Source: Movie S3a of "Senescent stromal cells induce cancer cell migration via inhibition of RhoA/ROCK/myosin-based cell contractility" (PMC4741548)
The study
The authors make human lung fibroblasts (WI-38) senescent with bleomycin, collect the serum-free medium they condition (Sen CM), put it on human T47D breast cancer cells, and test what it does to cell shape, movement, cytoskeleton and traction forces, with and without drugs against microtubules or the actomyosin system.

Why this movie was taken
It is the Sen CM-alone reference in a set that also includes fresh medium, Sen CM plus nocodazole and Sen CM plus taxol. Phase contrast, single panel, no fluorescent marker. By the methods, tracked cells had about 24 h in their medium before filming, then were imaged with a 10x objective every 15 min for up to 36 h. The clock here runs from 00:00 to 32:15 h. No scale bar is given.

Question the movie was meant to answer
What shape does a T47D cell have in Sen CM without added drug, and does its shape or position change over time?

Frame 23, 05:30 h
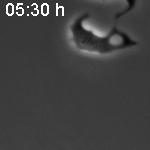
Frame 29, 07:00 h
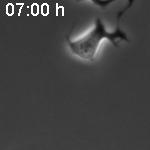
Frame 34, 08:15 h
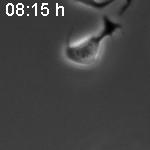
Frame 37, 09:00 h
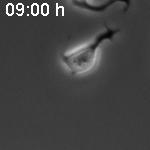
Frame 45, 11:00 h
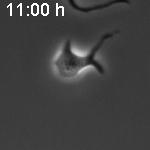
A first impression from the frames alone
Pale contrast may mean a thicker body and dark contrast a flatter one, reversing several readings in the notes. Seen: between 04:30 and 07:00 h the body changes from dark with a soft halo to pale and granular with strong bright flanks, while its outline looks smaller. At 29:00-30:15 h the body is again pale, with the strongest halo, beside very dark arms. Established: phase-contrast darkness does not rise steadily with optical thickness, because thick regions shade off or invert, and strong halos usually mark steep, thick edges. Inference: the cell may have contracted and thickened at 05:30-07:00 h rather than flattened (note 2). The dark feet and the 19:00 h dark mass may be modestly thick, spread cytoplasm rather than compacted heaps. This would change the account of where cytoplasm goes at each polarity switch.

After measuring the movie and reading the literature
Pale cell body is probably taller, not flatter
In the three elongated breast cancer cells measured, the body looks dark when spread and pale when its outline is small, which fits a body heaped up taller rather than flattened, although no movie measures height and the paper already shows the shrinkage and one tall cross-section.

No filmed cell has a measured height, so thickening remains an inference. What can be seen is this. Between 04:30 and 07:00 h the left margin and lower side of the T47D cell pull in and the body passes from dark to pale and granular between bright, straight flanks. Its hand-traced area falls 1013 to 791 px while body grey goes from 21 below background to 18 above. When the cell spreads again at 19:00-19:45 h it is dark, and when it is smallest at 29:00-30:15 h it is pale. Over 18 frames area and body grey run opposite (rho -0.92), also deeper inside the cell (-0.88) and in its upper and lower halves separately (-0.92, -0.86).

Several results cut the claim back. Brightness does not follow area step by step (opposite in 9 of 17 steps), and the body keeps paling after the area has stopped falling. The halo is not strongest at 29:00-30:15 h, and some strong-halo frames are dark. A steady shade makes the lower side paler in 17 of 18 frames.

The pattern recurs in both other elongated cells measured. In S1c the spread cell collapses and turns bright. In the blebbistatin cell the body is pale at 371-542 px and near or below background at 711-769 px. The FM and CN03 cells, judged by eye, do not switch. So 3 of 3 elongated cells measured show small-and-pale against large-and-dark states.

Why read this as height? The paper's confocal sections show one low, wide round cell and one tall elongated body. A simulated fixed-volume dome turns pale when small and tall, with dark 1-2 um arms, whereas flat discs of constant moderate height darken as they shrink. The model also darkens before it pales and needs about 11 um, so it shows plausibility only. I put the taller-when-pale reading at about 80% and flattening at about 7%. Changes in refractive index, volume or nuclear position are untested.

Two parts of the first note are not supported. Darkness does not prove thinness: model domes of up to 8 um stay dark, so the feet and the 19:00 h mass are unresolved. 'Contracted' means loss of spread area only; in the single blebbistatin cell the same change occurs with the myosin drug present.

The caution is useful for reading this movie, but little is new. The source paper plots the area loss (Fig 1c,e) and shows a tall section (Fig 2c), and pale thick cells are textbook phase contrast. What remains is a possible return between tall and low states after elongation, which quantitative phase imaging could test.

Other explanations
(a) Body flattened at 05:30-07:00 (earlier note): about 7%. For: no height measured. Against: outline shrinks in this cell and 2 of 2 other elongated cells measured; Fig 2c section is tall.
(b) Outline size alone at constant height: about 5%. In simulated flat discs of 1-7 um the smaller disc is darker, the wrong direction; for: a 10 um disc does turn pale when small.
(c) Directional shading (annulus or meniscus): likely contributor to dark/pale sides within one frame (17 of 18 frames); unlikely cause of the time change, since upper and lower halves each follow area (rho -0.92, -0.86).
(d) Halo leaking into small outlines: contributor; not sole cause, rho stays -0.88 at 5 px erosion and -0.83 in a fixed disc. The disc test does not fully remove it because narrow bodies lie nearer the halo (inscribed radius vs grey rho -0.60).
(e) Change in volume, refractive index or organelle/nucleus position: not testable here, about 10%. The movement of the granular, probably nucleus-bearing part may explain steps where brightness and area do not match.
(f) Focus drift: unlikely; arms and granules remain sharp by eye, not measured.

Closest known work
Nearest: PMC4741548 (opened, the source): same cells, reports the area loss and shows a tall yz section; left over is only the reading of phase brightness and its return in later spread states of the same cell.
PMC7463699 (opened, passages): quantitative phase of Rat2 fibroblasts; FAK-depleted elongated cells carry high central mass falling toward the process ends. Same layout, different cell, cause and method.
PMC5364506 (opened, passages): halo is an edge artefact of phase contrast; corrected phase gives thickness. Method only.
Brightening of rounded, thick cells in phase contrast is established knowledge.

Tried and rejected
Three automatic segmentations failed. The first optical simulation had the ring sign reversed and was discarded for a check. Whole-frame dark/bright counts include neighbours and were not used. My earlier S1c comparison of 2073 to about 420 px left the arms out of the late outlines; with arms it is 546-611 px. Main frames 107-122 likewise omit the tail, so tail-removed areas are used for the correlation. 'Strongest halo at 29:00-30:15' is not upheld. A step-by-step area-brightness coupling is not upheld (9 of 17). Searches found nothing on phase brightness as height in these cells.

